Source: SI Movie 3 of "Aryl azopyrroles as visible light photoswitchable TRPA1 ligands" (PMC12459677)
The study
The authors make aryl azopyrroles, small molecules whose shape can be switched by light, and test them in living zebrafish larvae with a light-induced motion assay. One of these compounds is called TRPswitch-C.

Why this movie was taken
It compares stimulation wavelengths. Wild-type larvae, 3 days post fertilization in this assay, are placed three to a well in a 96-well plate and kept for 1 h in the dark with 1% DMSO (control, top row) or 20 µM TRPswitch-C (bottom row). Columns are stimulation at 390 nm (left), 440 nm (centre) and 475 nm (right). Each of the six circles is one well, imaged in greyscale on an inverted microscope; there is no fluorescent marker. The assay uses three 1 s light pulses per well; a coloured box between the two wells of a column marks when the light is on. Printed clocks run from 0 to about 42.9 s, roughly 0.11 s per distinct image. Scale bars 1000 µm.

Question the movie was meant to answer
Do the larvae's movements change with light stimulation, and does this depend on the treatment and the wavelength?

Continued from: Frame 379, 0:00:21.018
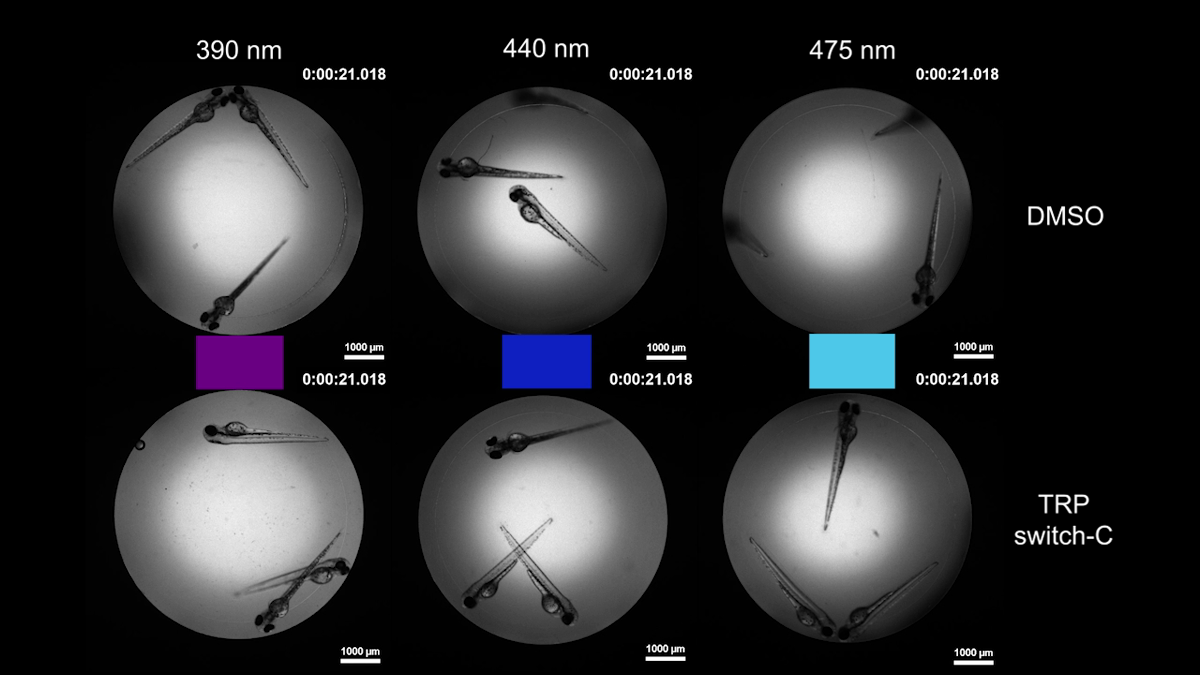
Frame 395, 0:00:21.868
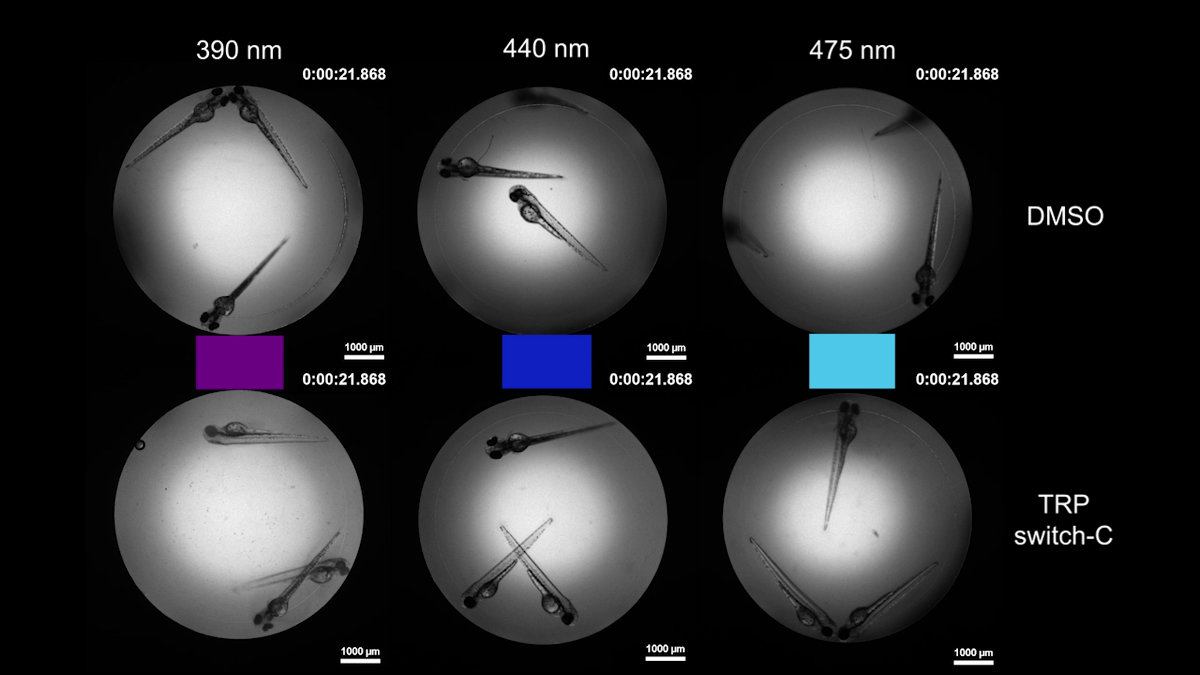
The swim circuits of the 390 nm TRPswitch-C larvae appear to fire again near the end of the second pulse. All three stay in place until 21.77 s, apart from a slow slight drift of the two crossed larvae, then at 21.87 s turn half-transparent in their old places, while specks in the well stay unchanged. Video blending or exposure probably mixes rest with the start of movement, so the direction and form of the bends cannot be read. One larva lies millimetres from the other two, so near-simultaneous onset favours a shared light-driven trigger over one bout jostling its neighbours.

The delay, about 0.75–1.0 s, is no shorter than the first responder's, giving no support to leftover active isomer priming the neurons. The pathway is evidently excitable again, so any desensitization of Trpa1b, the presumed target, has not abolished the response.

One treated 475 nm larva also fades slightly, perhaps starting to move; if so, it is earlier than after the first pulse. Treated 440 nm larvae show no clear bout. In the 390 nm DMSO well a different larva from the first pulse flicks its tail by about 0.1 mm at 21.34 s and stays in place. A second small flick within 0.5 s of violet onset makes a weak direct light response more plausible, but no control larva swims, so light alone still does not explain the bouts.

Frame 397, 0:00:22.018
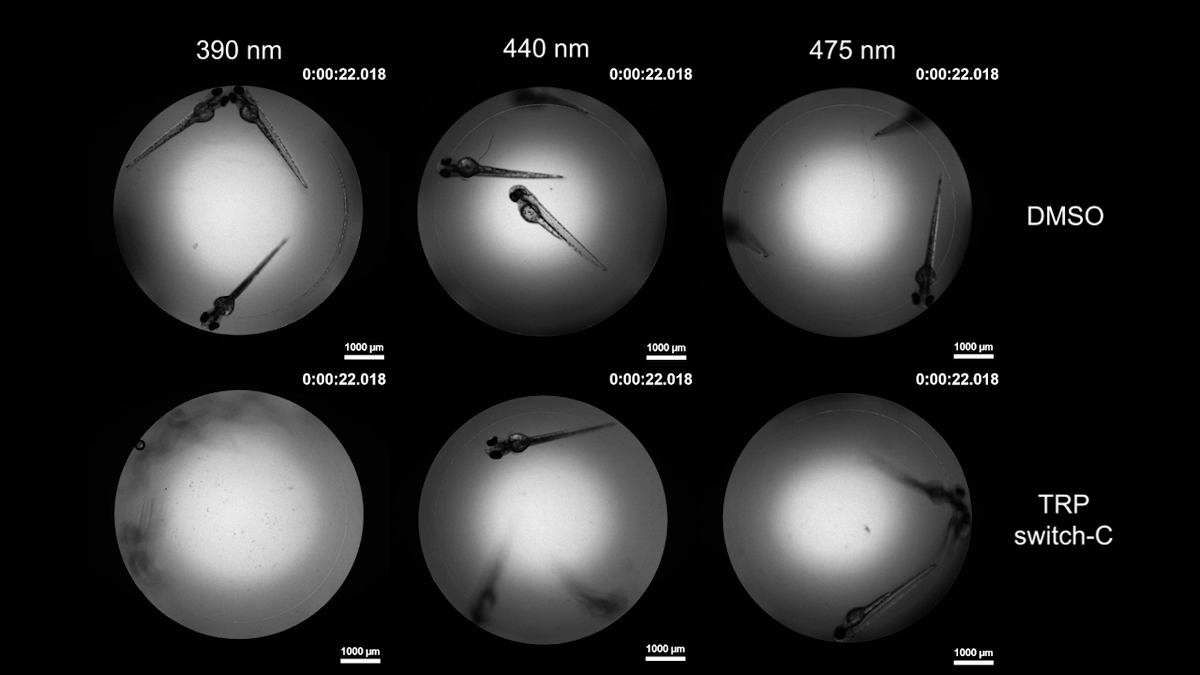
The swim circuits of seven of the nine TRPswitch-C larvae are now active as the second pulse ends, and all nine DMSO larvae stay still. In the 390 nm well all three larvae have left their places and survive only as smears along the opposite rim, which confirms that their earlier fading was the start of a bout. Two 475 nm larvae have reached the side wall, roughly 3.5–4.5 mm away in 0.15 s, or about 25–30 mm/s, so tail beats must drive them. Two 440 nm larvae are blurred near their resting places, so they are probably just starting.

One larva in each of the 440 and 475 nm wells has not moved, so wake alone does not shift every neighbour, and individuals probably differ in threshold. Onsets in the three wells now fall within about 0.25 s. The first 475 nm larva started about 1.8 s after onset of the first pulse but now takes about 1 s or less, and 440 nm also starts sooner than before. Leftover active isomer or sensitized neurons could contribute there, although 390 nm is no faster; this weakens a fixed wavelength-dependent delay.

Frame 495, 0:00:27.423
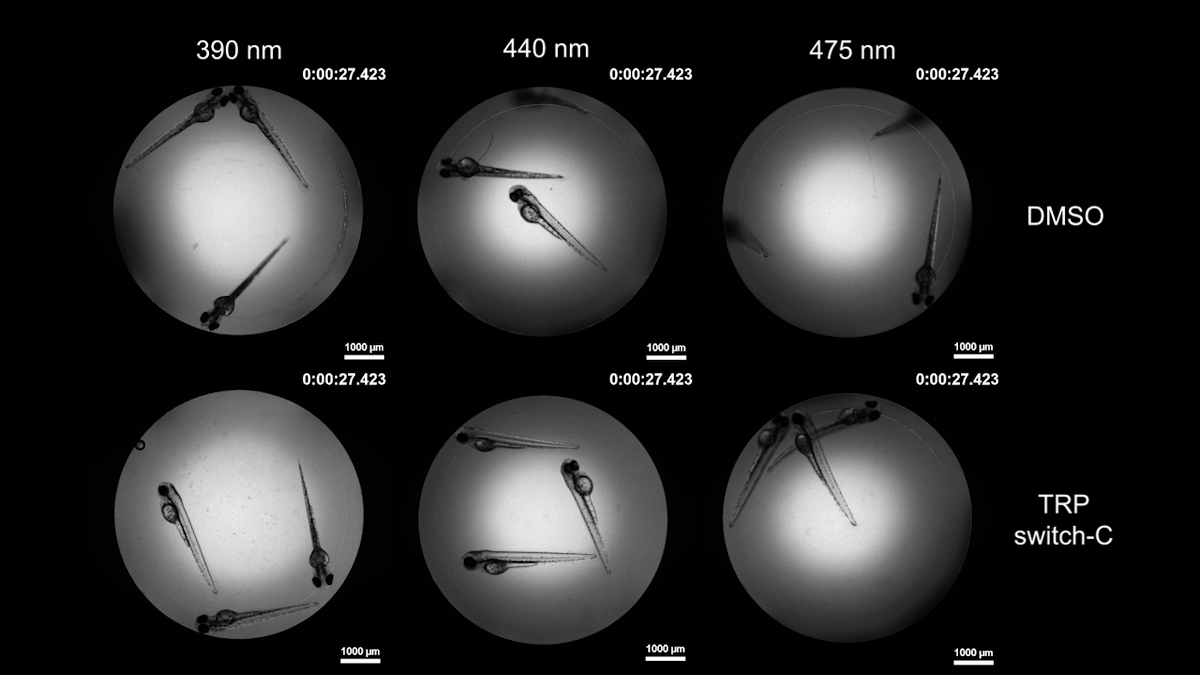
The second pulse has now recruited all nine TRPswitch-C larvae, while the nine DMSO larvae keep their places, so swimming again follows light plus compound. The two holdouts only start in the dark. The 475 nm one has left its resting place by 22.87 s; its 440 nm counterpart is unmoved then but gone by 23.77 s, probably slower to reach sensory threshold or jostled by its neighbours.

Swimming again outlasts the light, with larvae blurred and out of focus as they change place. The last large displacements come near 25.0 s at 390 nm and 25.1 s at 475 nm, after which those larvae mostly sharpen and settle, whereas two 440 nm larvae are still changing place near 27 s. All lie straight in new positions by 27.42 s, some on their sides.

Persisting active isomer holding Trpa1b, the presumed target, open could sustain this, as could recurrent circuit firing. With another photoactivated Trpa1b ligand, optovin, the current is sustained while light is on rather than rapidly inactivating, and larval motion outlasts a 1 s pulse by about 2 s [PMC5605526]. The later stop at 440 nm might reflect slower loss of active isomer, but three larvae per well cannot establish a wavelength difference.

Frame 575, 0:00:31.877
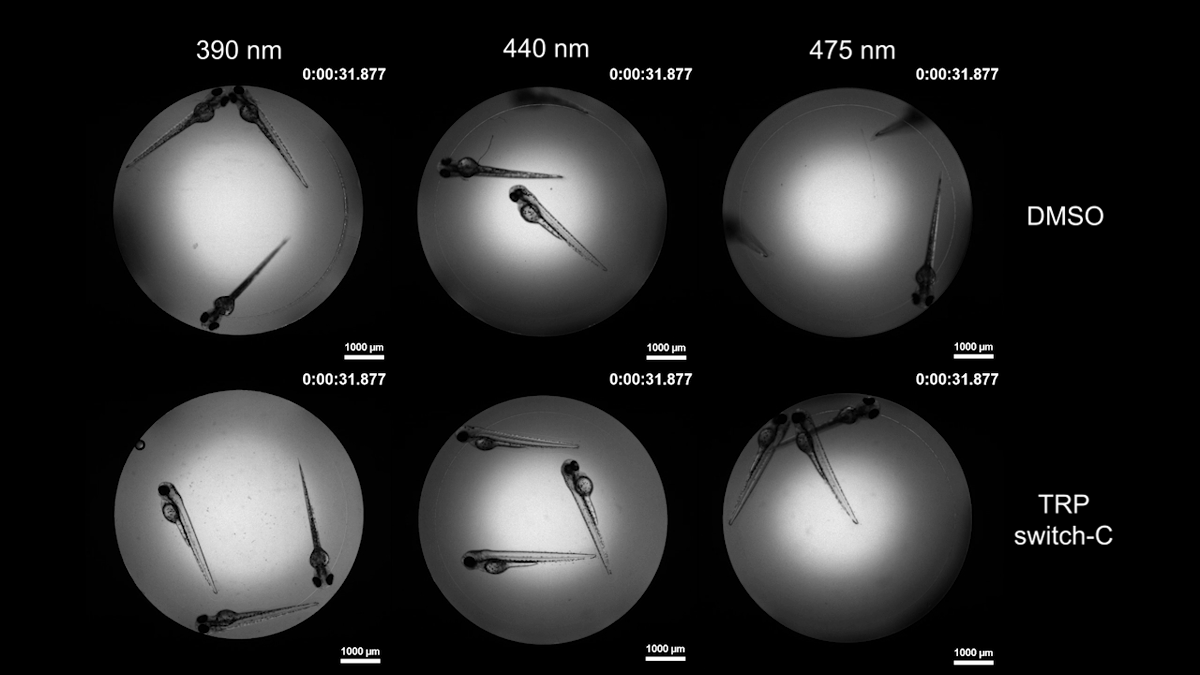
The swim circuits of all visible larvae, TRPswitch-C and DMSO, stay at rest for these 4.5 s without a light box. The 390 and 440 nm treated larvae hold their places. In the 475 nm treated well, the larva whose trunk crosses beneath its two neighbours in the image shifts its tail slightly and blurs there, while its head stays at the rim. The shift is small and mostly over within the first second or two, with no bend or change of place, so it is probably a passive tilt as the body settles.

The second response has therefore ended in all three treated wells, as the first did. Swimming again stops on its own within seconds, so any remaining active isomer is no longer enough to keep the circuit firing. Thermal loss of that isomer, desensitization of Trpa1b, the presumed target, or fatigue of the circuit could each explain this. Only the first pause had been shown to be reversible; a third pulse would test this one.

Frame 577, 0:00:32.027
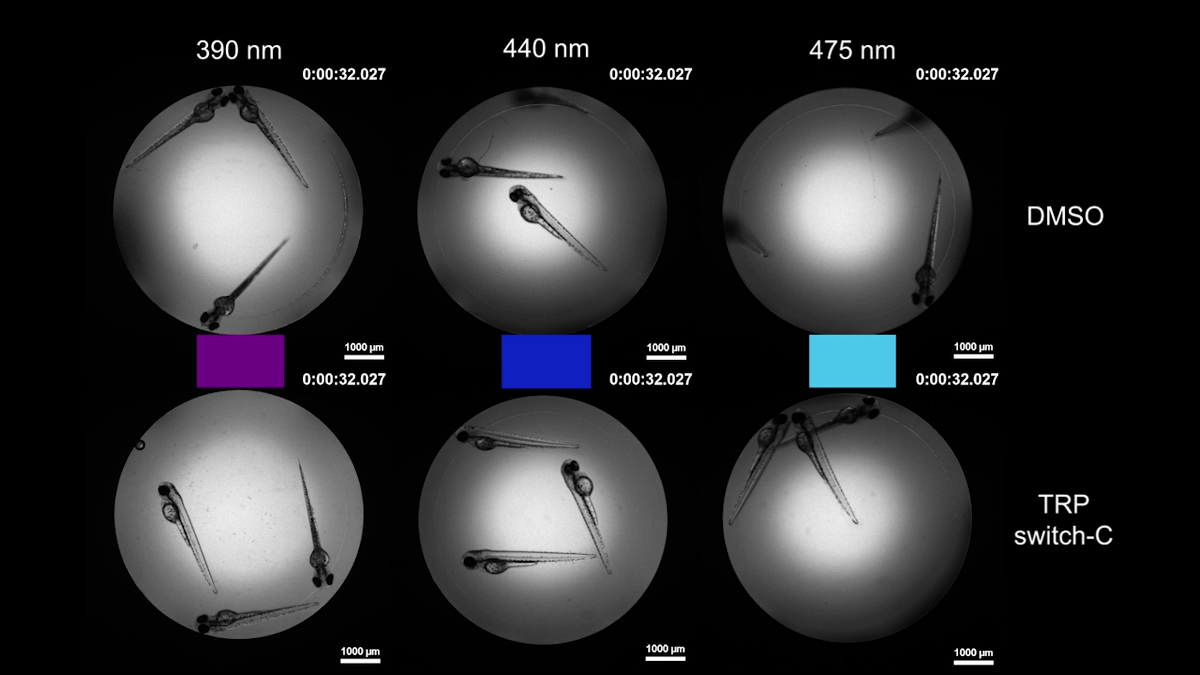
The third pulse reaches larvae whose swim circuits are at rest, and none has answered yet. The light boxes come on in all three columns, again about 11 s after the previous onset, while all visible larvae, DMSO and TRPswitch-C, keep their positions and trunk curvature. Light has been on for at most 0.15 s, so this silence says nothing against a drug effect. It also cannot exclude a direct light reaction like the small 390 nm DMSO tail flicks, which came a few tenths of a second after the two earlier onsets. The much later treated swims fit a slower build-up of active isomer and open Trpa1b, the presumed target.

The pulse now tests the second pause. Recruitment of all three wells within about a second would support the second response's timing over the delay of about 1.8 s first seen at 475 nm. Fewer or later responders would instead suggest accumulating desensitization or circuit fatigue. All nine treated larvae are in view, so each can be scored.

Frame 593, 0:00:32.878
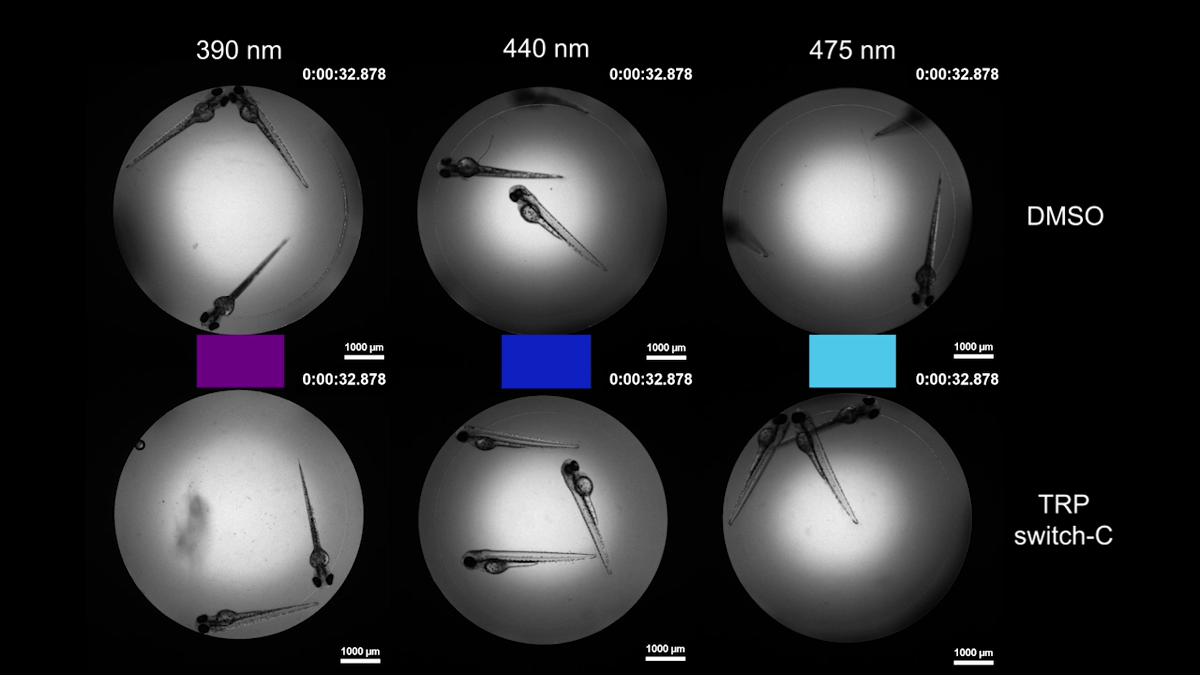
The swim circuit of one 390 nm TRPswitch-C larva is the first to fire during the third pulse. This larva is still at 32.77 s, but by 32.88 s its body is a smear about 2 mm long beside its old place, shorter than its resting length of about 3 mm. A strong bend or coil with fast tail beats would explain both the shortening and the blur, though the form of the movement cannot be read.

The delay, roughly 0.75–1.0 s, matches the second pulse and is, if anything, slightly longer than at the first. So the second pause was also reversible, and repeated light has not primed the 390 nm sensory neurons to fire sooner.

Its two neighbours and all treated 440 and 475 nm larvae have not moved, whereas all three 390 nm larvae were apparently starting at this point in the second pulse. Partial desensitization of Trpa1b, the presumed target, could slow recruitment, but ordinary variation in threshold would too, and later starters remain possible. All DMSO larvae stay still; this time no control tail flick accompanies the violet light.

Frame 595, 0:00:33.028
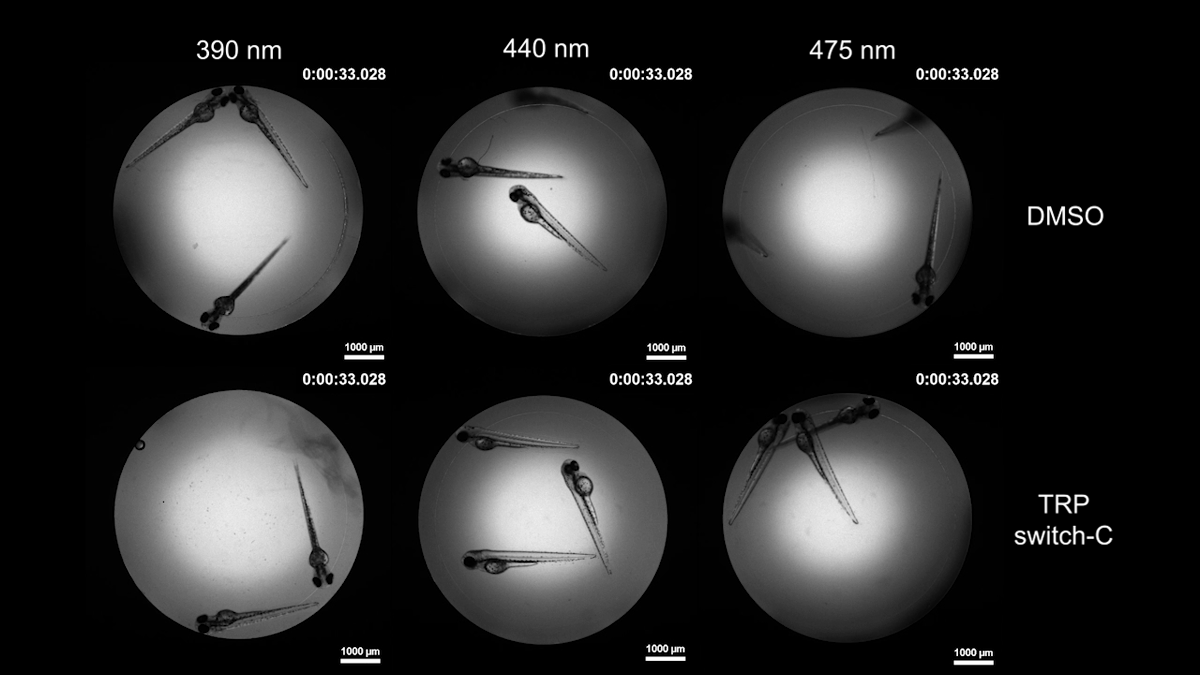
The swim circuit of the one active 390 nm TRPswitch-C larva keeps firing as the third pulse ends. Its blurred body has crossed to the opposite wall, nearly 4 mm in 0.15 s or about 25 mm/s, too fast for drifting or sinking, so repeated tail beats must be driving it. The nearer neighbour's tail tip shifts by about 0.1 mm while its trunk stays straight, which is probably rocking in the wake as the swimmer passes.

The light boxes are now off, and only one of nine treated larvae has responded, against seven at this point after the second pulse. This resembles the first pulse instead, so the early 475 nm response to the second pulse does not look like lasting priming by leftover active isomer. Partial desensitization of Trpa1b, the presumed target, or varying thresholds could explain the slower recruitment. The 440 and 475 nm treated larvae started in the dark after the first pulse, so their stillness is not yet failure. All DMSO larvae stay still.

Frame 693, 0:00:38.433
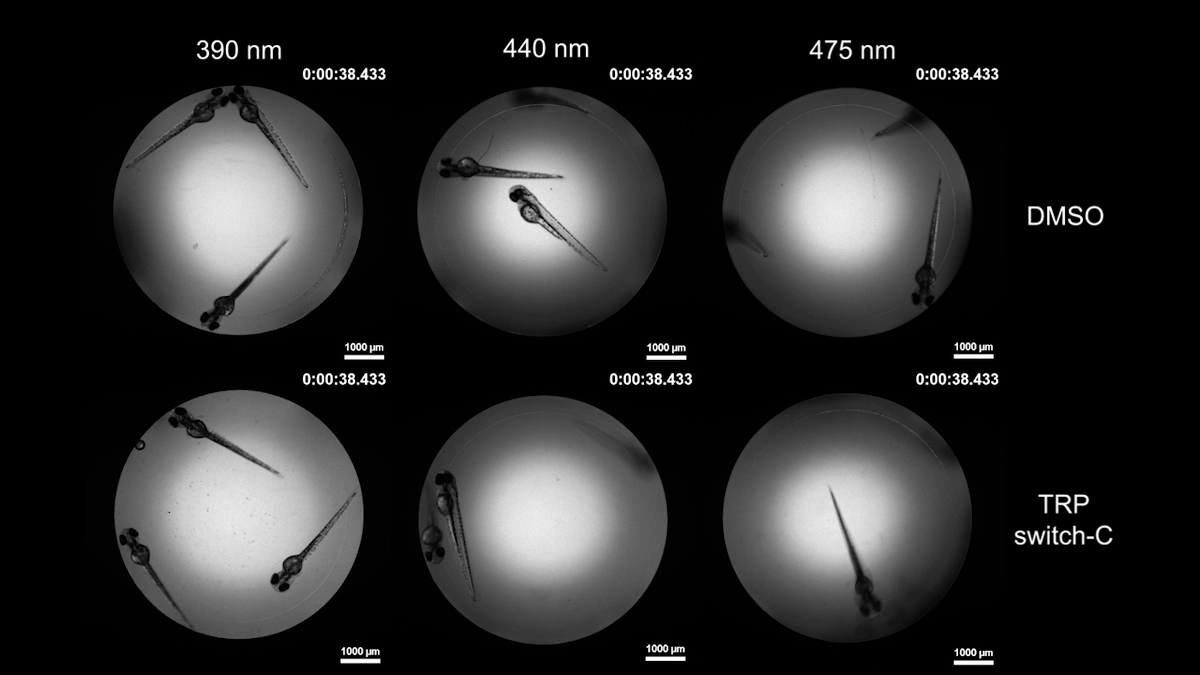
The third pulse has now recruited the treated larvae in all three wells, again mostly in the dark. The 440 nm well starts by 33.14 s, about 0.1 s after light-off, and the 475 nm well by 33.58 s; by then all three TRPswitch-C larvae in both have left their places. One 440 nm body is strongly curved and blurred, which points to active trunk contraction rather than passive rocking. At 390 nm the swimmer passes both neighbours near 33.14 s, and one is turned by about 20° before lying still again, probably jostled by it. The other leaves by 34.9 s, and the first then swings about another 40° with little head displacement by 35.8 s.

All nine DMSO larvae stay still, so swimming follows light plus compound a third time, with no complete loss through desensitization. The 390 nm well has led or tied each time, but 440 and 475 nm swap order between pulses, so a fixed wavelength-dependent delay is not established.

The 390 nm larvae settle by 36.68 s. At 440 nm, movement near the wall is fading, while a 475 nm larva still turns after 37.58 s. Earlier stopping at 390 nm could reflect faster loss of active isomer or Trpa1b desensitization, but at the second pulse 475 nm stopped almost together with it, so this stays tentative.

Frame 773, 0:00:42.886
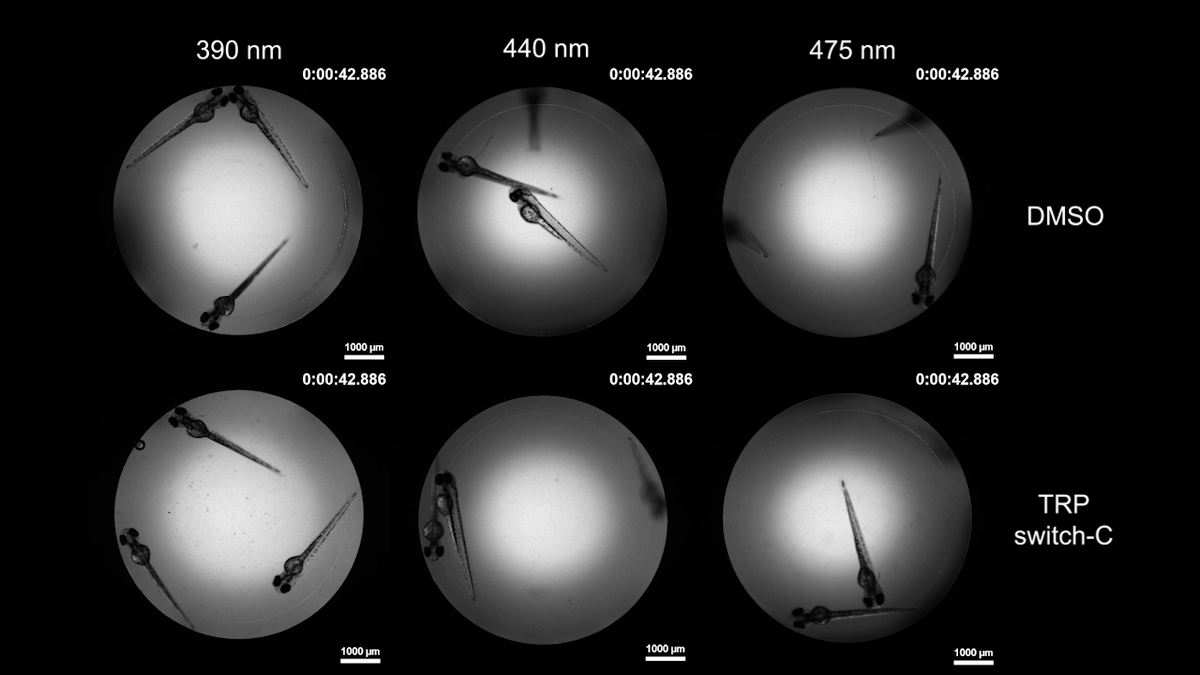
The swim circuits of the TRPswitch-C larvae fall quiet for a third time. The 390 nm larvae hold their places. In the 475 nm well the last activity ends by 39.13 s: one larva has come into focus along the wall and its neighbour has shifted about 0.35 mm, then both stay still. One out-of-focus 440 nm larva foreshortens to a compact shadow by about 40.1 s, then slowly lengthens again over about 2 s, more like tilting and sinking than a burst.

A DMSO larva in the 440 nm well turns by roughly 80° between 41.34 and 42.24 s, while its straight neighbour pivots about 10°, probably jostled. This comes more than 8 s after light-off, so it is most likely a spontaneous bout.

Across three pulses, treated larvae respond repeatedly at all three wavelengths. Controls show only two poorly timed movements in place or over short distances, plus one small tail flick at 390 nm in each of the first two pulses. That supports reversible, compound-dependent light activation. Three larvae per well cannot rank the wavelengths. Trpa1b is not tested here, but in a companion movie of this study trpa1b mutants given TRPswitch-C stay still through all three violet pulses, which supports it as the required channel.

